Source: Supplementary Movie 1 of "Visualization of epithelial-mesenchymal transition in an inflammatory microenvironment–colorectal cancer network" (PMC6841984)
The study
The authors build a red fluorescent reporter meant to follow epithelial-mesenchymal transition (EMT) reversibly in living human colorectal cancer cells, and use it to test how inflammatory cytokines, growth factors and macrophages affect these cells.

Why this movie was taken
It is the non-treated control for companion movies of the same cells given TNF-α or IL-1β. The cells are HCT116-VRV3, human HCT116 colorectal cancer cells stably carrying red fluorescent protein (RFP, TurboFP635) under the promoter of the mesenchymal gene vimentin, with the vimentin 3′-UTR. Red is intended to report vimentin-type regulation, and so EMT; the grey image appears to be transmitted light showing cell shape. Single panel, cultured cells, FV10i confocal microscope, 48 frames. The legend says 48 h of imaging; the frame interval is not stated (about 1 h if evenly spaced). No clock or scale bar is visible in the frames seen.

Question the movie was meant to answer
Without added cytokine, how do the shape, cell-cell contacts and red signal of these cells behave over time?

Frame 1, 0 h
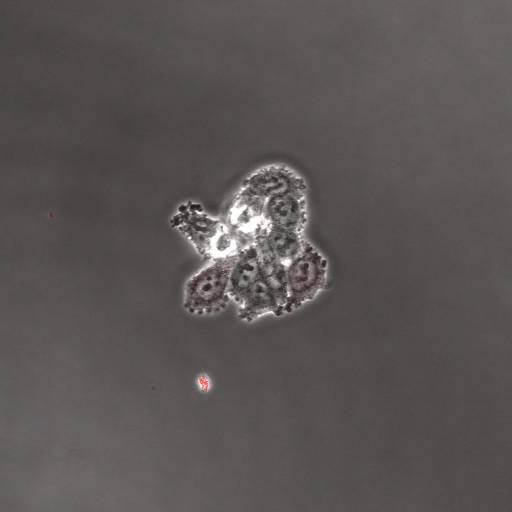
HCT116 cells are colorectal cancer cells that keep much of their epithelial character: they usually grow as cohesive islands, held together by E-cadherin junctions coupled to actin, and make little vimentin. In EMT, transcription factors such as ZEB1 and Snail typically weaken those junctions and favour vimentin, so cells elongate and separate. Here the vimentin promoter drives RFP, while the vimentin 3′-UTR adds control over the mRNA's stability and translation. RFP therefore reports vimentin-type regulation, with a lag for protein synthesis and turnover, and not vimentin filaments themselves. With no cytokine added, the movie asks how much shape, contact and reporter activity drift on their own.

At the start, roughly ten cells form one compact island, closely apposed and with nucleoli visible in several nuclei. The junctions are unlabelled, so adhesion is inferred from this packing. Two cells at the island's lower margin carry weak RFP while their neighbours show almost none, so basal reporter activity already differs between cells; both remain attached, so this is not evidence of EMT. One elongated cell projects from the side, and small knobs along the free edges are probably protrusions or ruffles. The very bright central cells are probably rounded or thicker, perhaps near division. The small, intensely fluorescent body outside the island is probably cell debris and should not count as induction.

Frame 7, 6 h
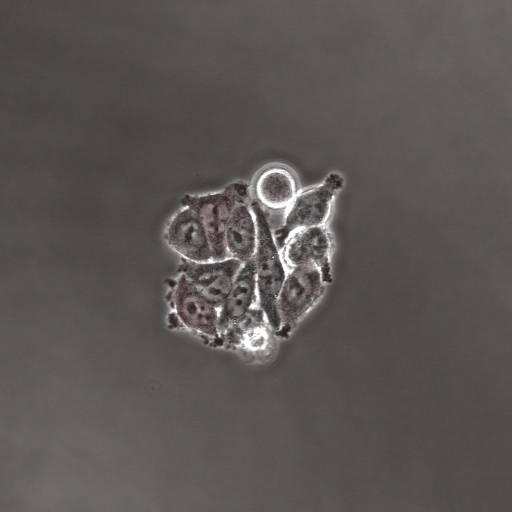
The island is proliferating and rearranging, even without added cytokine. On its right flank, one cell rounds up by 4 h and is replaced by two small round cells at 5 h, probably daughters that then begin to respread. A lower-edge cell also rounds and appears paired at 4 h, probably another division. The upper cell is still flat at 5 h but nearly spherical at 6 h, as expected when mitotic cells loosen matrix adhesions and stiffen their actomyosin cortex.

The initially bright cells have largely spread into a row, so they were rounded or thick, though division there remains uncertain. Gaps open between subgroups, yet the island does not scatter. Its narrow central cell stretches between neighbours without obvious RFP, so elongation and reporter activity are not tightly coupled. RFP persists in the lower-left cell and becomes visible in a cell of the upper row; this small gain could reflect reporter accumulation or altered thickness and focus.

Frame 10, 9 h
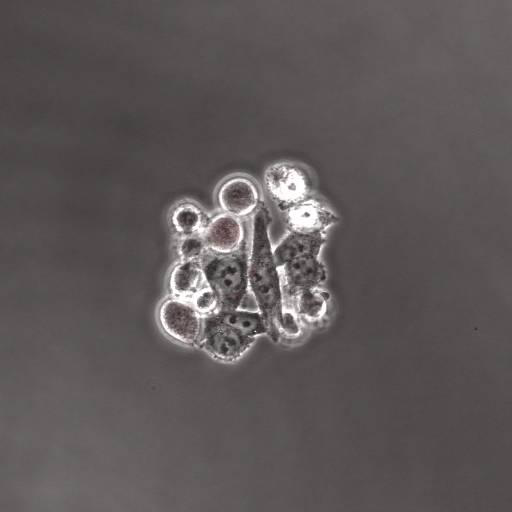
The island is passing through a burst of mitosis without added cytokine. The upper sphere divides by 7 h into a small pair, and the flat cell beside it draws in and becomes thick at the same time, so the bright bodies at the top by 9 h are probably its reattaching daughters plus this neighbour. The left upper cell goes from flat at 7 h to spherical at 8 h to two small round cells at 9 h. Its lower neighbour skips the visible sphere and appears as a pair by 9 h, so rounding and cleavage can both fit within an hour. The lower-right cell that carried weak RFP is also flat at 8 h and replaced by round bodies at 9 h, probably another division. Two more upper cells and the lower-left cell have just rounded; their smooth outlines favour mitosis over apoptotic blebbing. This clustering probably reflects shared ancestry, with sister cells still cycling nearly in step. The lower-edge pair is now flat, supporting the earlier division call.

RFP had already strengthened in the upper-row cell while it was flat, by nearly half between 6 and 8 h, and it does not rise further when that cell becomes a sphere. Rounding therefore does not explain it; modest reporter accumulation or a focus change would, and the signal stays weak and confined to a few cells. The spindle-shaped central cell neither rounds nor clearly gains RFP, and the island stays together.

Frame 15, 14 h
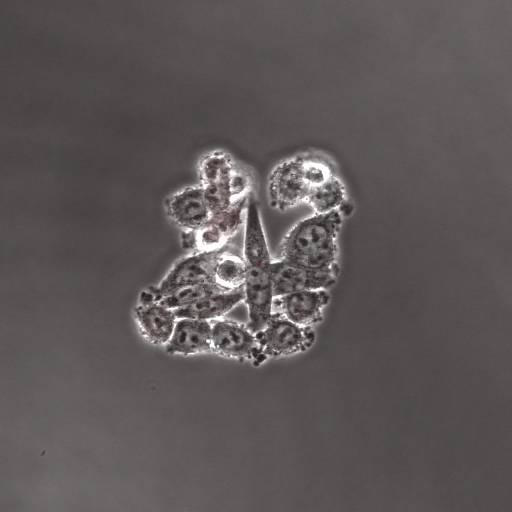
The island is finishing its mitotic burst and respreading. By 10 h the lower-left sphere has become two small round cells, the top sphere appears as a pair, and the RFP-bearing sphere has probably divided too. The lower-left daughters flatten by 11 h, presumably as they rebuild matrix adhesions, and one then stretches inward between neighbours. Both keep weak RFP, as expected when a stable protein is partitioned at division. RFP also persists in a flattened cell of the upper-left group, so rounding alone does not explain its brightness; reporter level really differs between cells, probably by lineage.

Respreading is uneven: the lower-right cells pile up from 10 h and flatten only by 14 h, while the upper-right cells remain thick. The cell beside the spindle suddenly rounds at 14 h, probably entering mitosis. Clefts widen between lobes, yet the island stays together, and the spindle cell still shows no clear RFP gain. Growth and motility thus reshape contacts without evident EMT.

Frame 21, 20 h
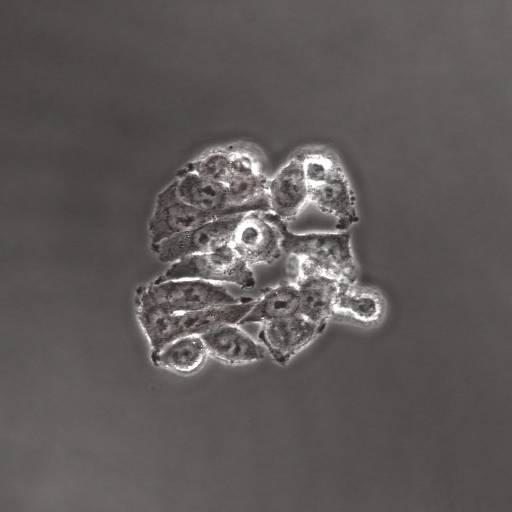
The island is pulling back together: the long central cell loses its spindle shape between 14 and 15 h, and an oval, thick cell occupies its place. Its elongation was therefore reversible, probably set by tension between neighbours rather than by a stable mesenchymal state. Whether it then divided is unclear. The two spheres there at 17 h could be its daughters, those of the cell that rounded beside it, or one of each. One is still spherical at 20 h, long for an unperturbed mitosis, so slow reattachment or a position on top of neighbours is plausible.

The upper-left lobe spreads and rejoins the main island by about 17 h, and the two upper lobes touch by 20 h, while new gaps open in the centre and right. A right-flank cell rounds at 19 h; by 20 h a round cell protrudes there on a narrow connection, possibly a division but not yet resolved. RFP stays weak and becomes fainter in the upper-left cells as they flatten, so thinning or dilution fits better than induction.

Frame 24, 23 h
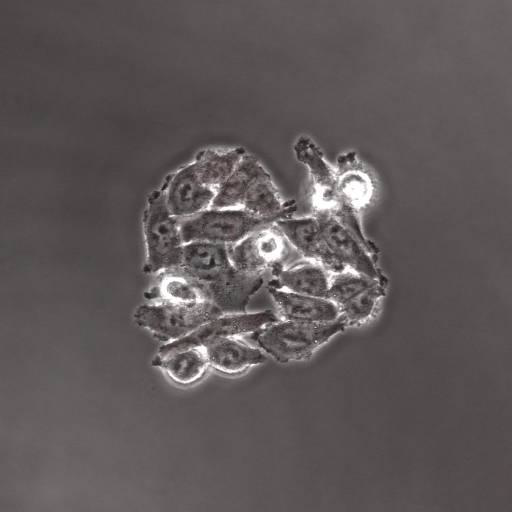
The island is reconnecting through its centre while its upper-right lobe breaks contact with the upper-left cells. By 21 h the protruding right-flank cell has pulled back against the island, and it flattens by 22 h. Two nuclei lie there at 23 h, which supports the tentative division call, so its narrow connection was not the start of scattering. Neighbouring cells spread into the central gaps, probably by lamellipodial crawling.

In the upper-right lobe, one cell has sat rounded on its neighbours since the lobe began to respread, and it is unchanged at 21 h. At 22 h the flat cell beside it is replaced by a second round profile, so two existing cells now look round and no division needs to be assumed. By 23 h one is a dense sphere beside an elongated cell reaching outward, yet thin extensions still tie the lobe to the right flank. A left-edge cell also rounds at 23 h, perhaps entering mitosis.

The central round cell has kept its shape since about 17 h, so prolonged mitosis is now unlikely; it probably sits partly on its neighbours. Weak RFP persists in the upper-left and lower-left cells, including a narrow lower one, without clear induction.

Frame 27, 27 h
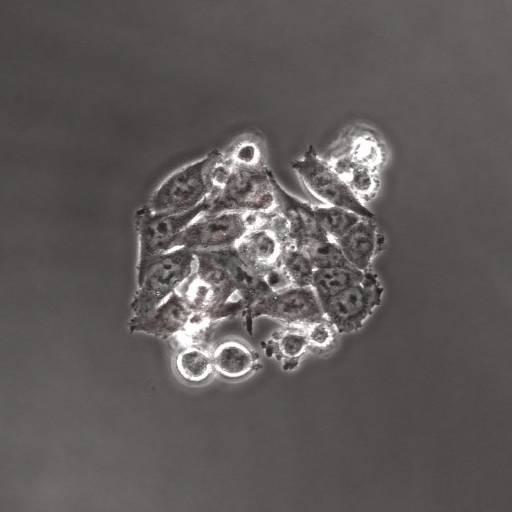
The island has entered a second burst of mitosis, roughly 17 h after the first, close to one HCT116 cell cycle and consistent with partly synchronous sister lineages. On the lower-right edge, a cell flat at 25 h is spherical at 26 h and a blebbing pair at 27 h; such blebs are common as daughters reattach. An RFP-bearing upper-left cell rounds by 26 h and is replaced by two small round cells. Central and right-flank cells also round, and smaller cells then spread there, largely closing the gap. At the lower left, two already separate neighbours, probably the sisters born at the lower edge at 4 h, lose their flat shape: one is spherical by 25 h and the other by 27 h, probably each entering mitosis. The narrow RFP-bearing cell above them is gone by 25 h and round, bright bodies lie near its place, so it too probably shortened or rounded.

The upper-right sphere becomes two cells between 25 and 26 h, probably daughters. Its elongated neighbour broadens along the island rather than leaving. RFP remains weak, with only a small brighter patch in an upper-left cell, so proliferation and crowding, not EMT, explain most of these shape changes.

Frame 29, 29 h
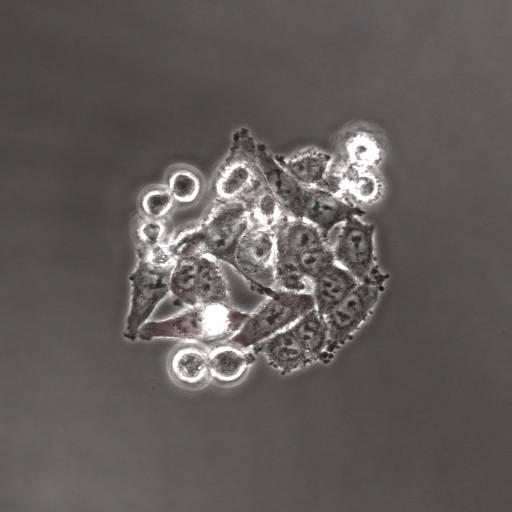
The island is still in its second mitotic burst, and divisions are opening and closing its contacts. On the left edge, two cells flat at 28 h are replaced by 29 h by a clear round pair and, below it, two smaller, less distinct round cells, probably both divisions. Their retraction from the matrix leaves a notch there. The lower-right pair flattens side by side by 28 h, supporting that division. The elongated upper-right cell rounds at 28 h and is replaced by flat, ruffled cells at 29 h that reconnect the lobe, so it probably divided, although cleavage was not captured.

The two lower-left spheres stay undivided, one for at least 4 h and the other for 2 h, which weakens my call that both were entering mitosis; slow attachment or arrest is possible. The central round cell finally spreads.

RFP stands out in a lower-left cell stretched across a gap and its neighbour, yet both stay attached. A very bright, dense round body, probably another rounded cell, rides on the stretched cell at 28 and 29 h. This lineage was already weakly positive, so tension plus basal reporter activity explains the picture better than EMT.

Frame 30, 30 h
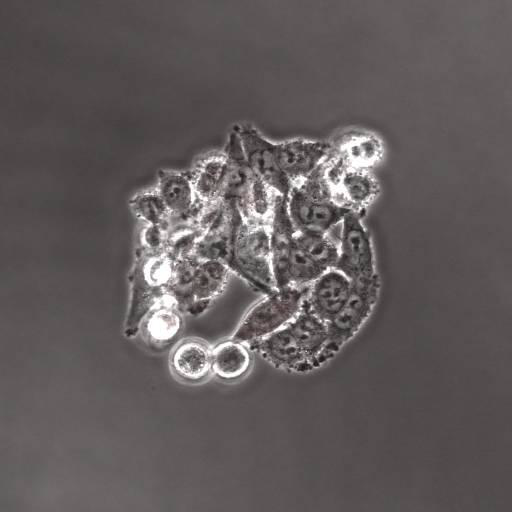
The island is sealing its upper margin while losing a cell bridge at the lower left. The clear left-edge pair flattens within an hour into two cells with visible nuclei, supporting that division call, and the notch beside them largely closes. The thick upper cell also seems to spread, and the top cells now form a nearly continuous edge to the upper-right lobe. Renewed matrix adhesion and lamellipodial crawling probably drive this.

The RFP-bearing cell that spanned the lower-left gap is gone, leaving the gap open to the outside. A bright sphere with faint RFP, capped by a second bright mass, now lies near its former outer end. The bridge cell has probably recoiled there under tension, but the dense body that rode on it may be part of this cluster, so which of them carries the RFP is unclear and mitosis need not be involved. Its elongation was in any case short-lived, which argues against stable EMT. Its former RFP-bearing neighbour stays spindle-shaped and attached, without clear gain in RFP.

The two lower spheres remain undivided after at least 3 h, and one after about 5 h, making ordinary mitosis in both still less likely.

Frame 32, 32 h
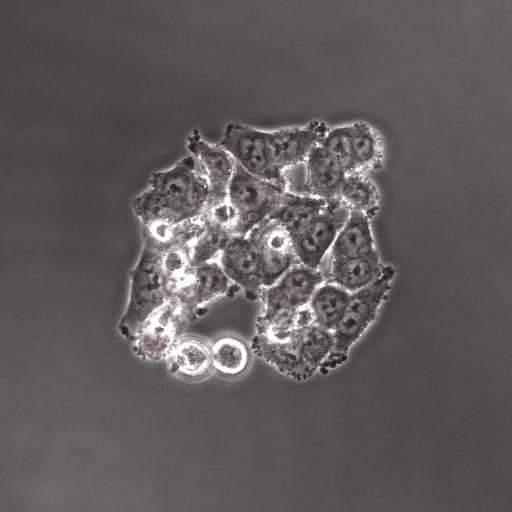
The island is respreading as its second mitotic burst winds down. The thick upper-right cells flatten by 32 h into a sheet with clear nuclei, and the right-hand gap narrows to a slit, though a small new hole opens in the upper-right lobe. Renewed matrix adhesion and crawling probably drive both.

The RFP-bearing spindle loses its shape by 31 h. Ruffled, thick material and a compact, weakly RFP-positive cell occupy that region, so it probably shortened into the lower-right lobe, again arguing against a stable mesenchymal state. The bright lower-left cluster shows two lobes at 31 h, then an RFP-bearing cell flattens there at 32 h beside thick material. Because two bright bodies already lay together an hour earlier, the lobes may be two older cells and division is not established; simple reattachment fits, and lasting loss of adhesion is now unlikely.

The two lower spheres have stayed round for at least 5 h, one for about 7 h, and that one is turning granular, with a bright refractile streak. Arrested mitosis, poor attachment or declining viability fits better than normal division. A cell on the right flank extends a pointed protrusion but stays attached, and RFP shows no clear overall rise.

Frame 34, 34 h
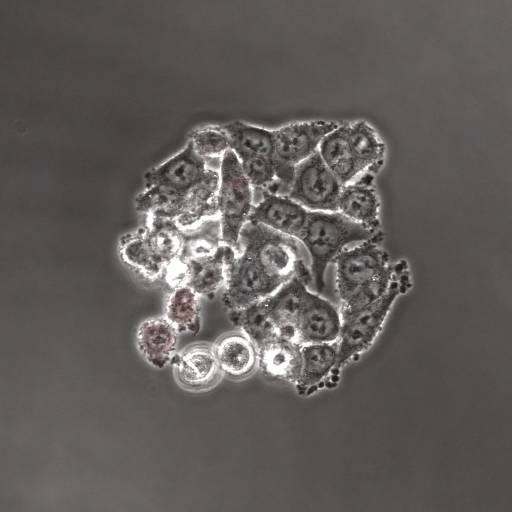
The lower-left RFP lineage is losing its neighbours' cover while the upper island closes up. The long left-edge cell bows inward at 33 h and by 34 h has apparently retracted upward, probably as its matrix adhesions released under actomyosin tension. This leaves two compact RFP-bearing cells joined to the island only by narrow contacts. One of them was hidden in the thick material until now, so they could be the two cells that were stacked there from 28 h as easily as new daughters. They look brighter, but compact shape and clearer focus could account for it, so new promoter activity is not shown.

In the upper-right lobe, a cell spreads into the hole by 33 h and the contacts then tighten. The weakly RFP-positive central cell narrows from a polygon to a spindle between 33 and 34 h, too fast to require a new EMT programme; crowding or pulling by neighbours is likelier. A second cell, without obvious RFP, draws out a tail into the right-hand cleft, again separating shape from reporter.

The two lower spheres remain undivided after at least 7 h, further against normal mitosis.

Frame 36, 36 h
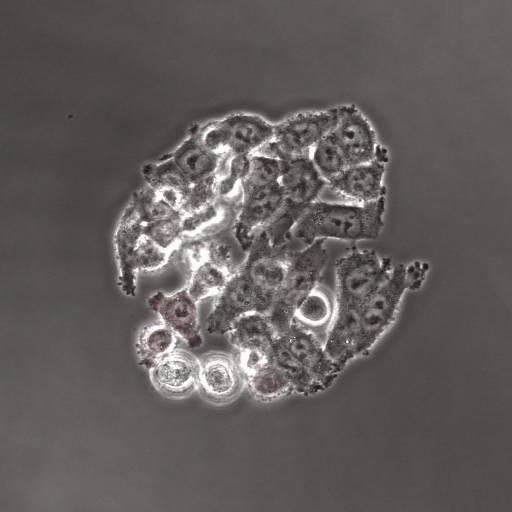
The island is tearing open along its right side while dividing and respreading elsewhere. The cell with a tail in the right-hand cleft withdraws it by 35 h and lies across the upper lobe by 36 h, so the cleft opens to the outside. The right-flank cells stay joined through the lower lobe, so this is lost local contact, not scattering. Beside them, a cell still flat at 35 h is spherical at 36 h, probably entering mitosis; its retraction may have widened the gap.

At the lower edge, a thick cell is replaced by two small round cells at 35 h, probably daughters, and one weakly RFP-positive cell is spreading there by 36 h. The weakly RFP-positive central spindle loses its shape within an hour, again arguing against stable EMT. The upper lower-left RFP cell extends pointed protrusions while its RFP-bearing neighbour rounds, without clear gain in RFP. Left-edge cells spread outward again into an arc without obvious RFP. The two lower spheres remain undivided after at least 9 h.

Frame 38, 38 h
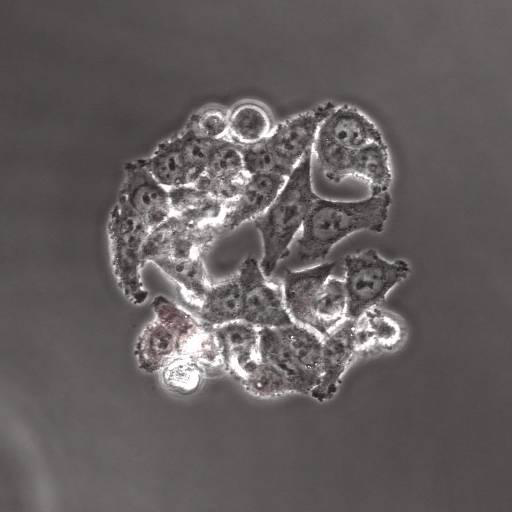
The island is pulling itself into lobes as tension opens gaps between cells that stay linked at their margins. Two central cells draw toward the lower lobe, opening a hole by 37 h that widens by 38 h, while the cells facing it become triangular or spindle-shaped without obvious RFP. A second hole opens beneath the upper-right lobe. Changes this fast fit actomyosin contraction and local loss of contact, probably aided by mitotic retraction, better than EMT.

An upper-edge cell still flat at 37 h is spherical at 38 h, probably entering mitosis; the smaller round body beside it is probably an older neighbour. On the right flank, a flat cell becomes a blebbing, possibly paired mass within an hour. The sphere beside that flank is replaced by thicker, respreading cells, so it probably divided, though cleavage was not caught.

The rounded lower-left RFP cell flattens without visible division, its RFP persisting without clear gain. One undivided sphere is little changed in size but is now densely granular and bright, continuing a change that began hours earlier and suggesting declining viability; the other moves against the RFP cells and merges into thick material.

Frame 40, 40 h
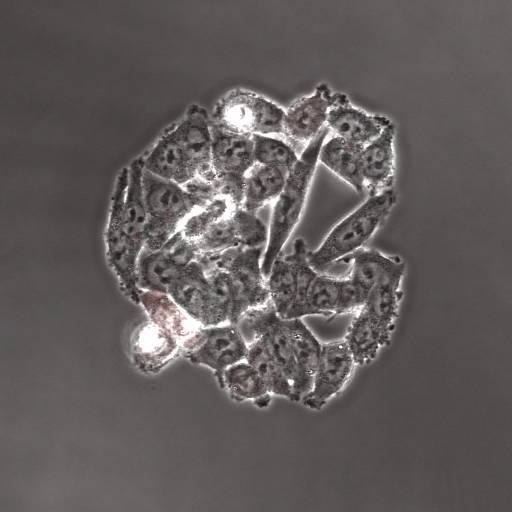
The island is filling its central gaps while cells on its right are stretched between separating contacts. Neighbours advance into the left notch by 39 h and into the large central hole by 40 h, probably by lamellipodial crawling. To the right, two neighbours touching at 39 h come apart by 40 h. One narrows into a needle-like spindle; the other stretches from the upper-right lobe to the lower lobe, closing the mouth of the cleft. Neither shows obvious RFP, so tension explains their shapes better than EMT.

The blebbing right-flank mass flattens within an hour, arguing against death and fitting daughters reattaching. Lower-lobe cells shrink to thick bridges at 39 h, then respread as a row, leaving a new hole. The upper sphere also disappears, but no clear pair is seen, so mitosis there remains unproven.

Weak RFP appears in an upper-edge cell as it compacts, so concentration could explain this. The narrowing lower-left cell rises by about a fifth between 38 and 40 h to the strongest RFP yet seen in an attached cell; narrowing could still account for so small a gain. The dense rounded body lying on the RFP pair is probably the granular sphere, which sat at that spot before.

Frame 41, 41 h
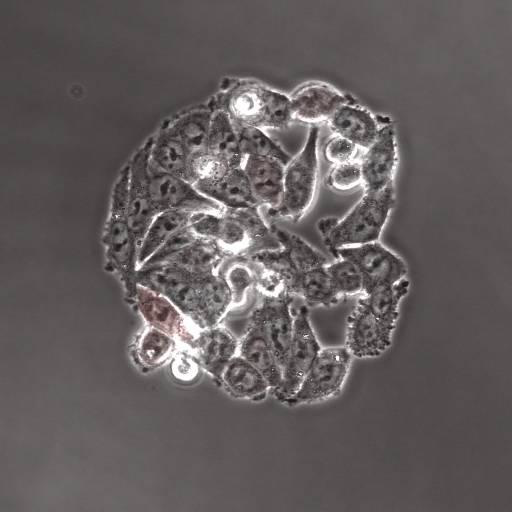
The island is releasing tension on its right side. The needle-like cell loses its hold on the lower lobe and recoils within an hour into a teardrop with one tail still reaching up, while the cell stretched across the cleft also shortens and broadens, keeping contact with the lower lobe. Such quick recoil fits detachment under actomyosin tension and again argues against a stable mesenchymal shape.

At the cleft's edge, a flat upper-right cell is replaced by two small round cells, probably daughters. The upper-edge RFP cell becomes a smooth dome, perhaps approaching mitosis. In the centre, thick, rounded cells pile up beside a reshaped gap, while left-hand cells are drawn into narrow wedges.

At the lower left, the bright body now lies apart from the RFP pair as a small, dense sphere, so it was not part of either; it is probably the shrunken granular sphere. Both RFP cells stay attached, and the upper one has brightened again, to about 1.4 times its 38 h level while still spread. Reporter accumulation in this one cell is therefore becoming plausible, without scattering. Weak RFP is clearer in a central cell, a change too small to show induction.

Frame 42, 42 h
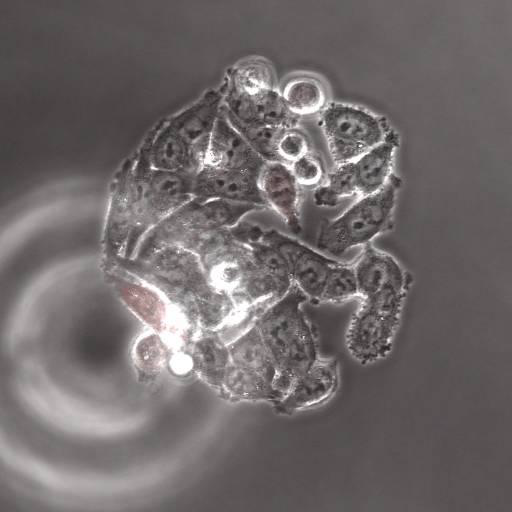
The island is losing the contacts that closed its right-hand gaps while cells there enter and leave mitosis. The upper-edge RFP dome becomes a sphere, strengthening the mitosis call, and a gap opens where it met the upper-right lobe, probably because rounding withdrew it. The teardrop cell is gone, and two small round cells lie near its former place. They are probably its daughters, as flat cells now occupy the earlier pair's site, although that pair could have shifted across the cleft.

Having lost that neighbour, the weakly RFP-positive central cell contracts within an hour from a polygon into a teardrop with a trailing tip. Its brighter look fits concentration better than EMT. A lower-right bridge also parts, leaving the flank cells as a finger still attached above, while neighbours spread into the central gap.

The lower-left RFP pair persists, but out-of-focus rings there make its intensity hard to compare.

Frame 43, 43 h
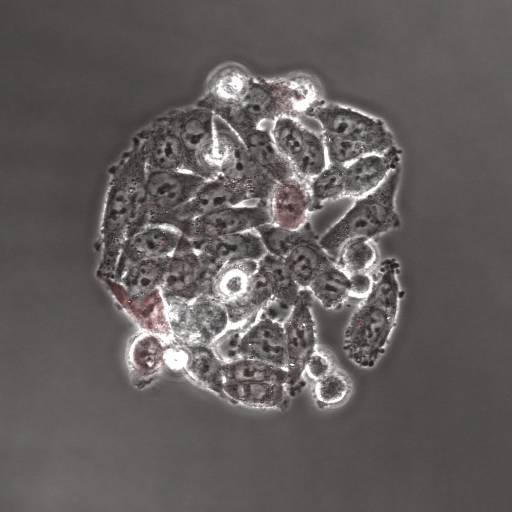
The island may be entering a third mitotic burst, about 16 h after the second, and division now costs it a contact. At the lower-right tip a flat, ruffled cell is replaced by two small round cells. At the base of the right-flank finger two more appear, so the anchoring cell has probably rounded and divided. The rest of the finger draws into a spindle with two nuclei, probably two sister cells, that only abuts one of these round cells and has lost its spread bridge to the island. Loss of its anchor explains this near-separation better than EMT, and its RFP stays near background.

The two small cells in the cleft flatten side by side with visible nuclei, supporting their division call, and help reseal the upper gap. The RFP-positive teardrop shortens into an oval that contacts cells on both sides, so its tail was transient. Its summed RFP more than doubles within the hour, so concentration alone no longer explains its brightness; a focus change or reporter accumulation could. The upper RFP sphere gives way to an RFP patch beside bright material; cleavage is unresolved.

The lower-left RFP cell becomes a concave triangle stretched between contacts. Its RFP is now about 1.7 times its 38 h level, after rising in each hourly frame, including those before the out-of-focus rings, so clearing rings are not the cause. Local reporter accumulation is likely, yet the cell stays attached and its neighbours stay dim.

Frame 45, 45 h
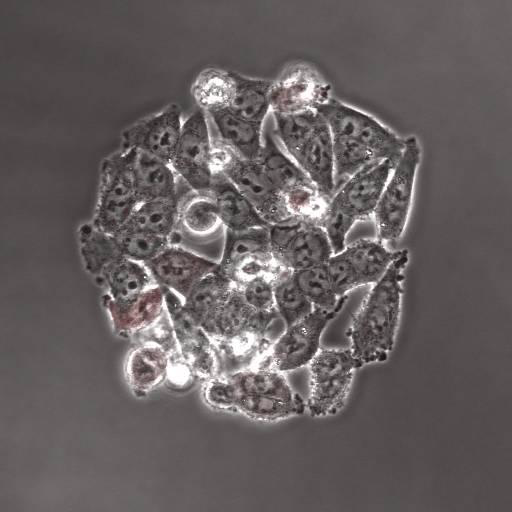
The island is taking its detached cells back while more cells round up, and this weakens the case for escape. The two-nucleus right-flank spindle is clear of the island at 44 h, but by 45 h it meets a spreading cell above and the lower-right cells below, enclosing the gap. Those contacts form as the small round pairs on both sides flatten, which supports both division calls. Its separation was thus brief, and renewed spreading and adhesion without clear RFP gain argue against EMT.

The RFP-positive central oval is a sphere at 44 h and an RFP patch beside bright, irregular material at 45 h; mitosis is likely, but cleavage is unresolved. A left-central cell, flat at 44 h, is replaced by a sphere at 45 h beside a new hole, probably through mitotic retraction. A lower-edge cell also rounds at 44 h, with its outcome obscured by thick material. These events strengthen the idea of a third burst.

The lower-left RFP triangle shortens into a block by 44 h, so that shape was transient too, and its RFP levels off instead of rising further. At the lower edge, RFP becomes measurable by 45 h in two flat cells lying side by side.

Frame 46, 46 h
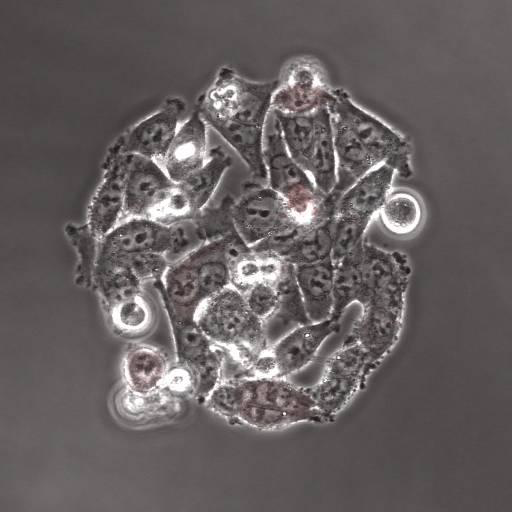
The island is trading contacts as cells round and respread. On the upper right flank, a long flat cell is replaced within an hour by a sphere, probably entering mitosis; its retraction opens the neighbouring gap to the outside. Just below, the once-separated cells now join their neighbours in a continuous arc, further evidence that their isolation was temporary.

The left-central sphere disappears and flattened cells occupy its gap, possibly daughters, though cleavage was not seen. A new cleft parts the cells above. In the centre, a bright body now contains two adjoining round profiles, suggesting another division. At the upper-left edge, the dense granular sphere that has lain on a flat neighbour for several hours breaks into refractile globules, which fits a dying cell better than one respreading.

At the lower left, the strongly RFP-positive block is gone from its place and a sphere without clear RFP lies there. RFP stayed visible in other cells that rounded at 42 and 44 h, so this sphere is more likely an unlabelled neighbour and the block may have detached. One round RFP-positive cell remains beside new out-of-focus material. At the lower edge, by contrast, RFP about doubles in the flat pair, which is spreading and cannot be brightening by compaction. These gains remain local and show no general induction.

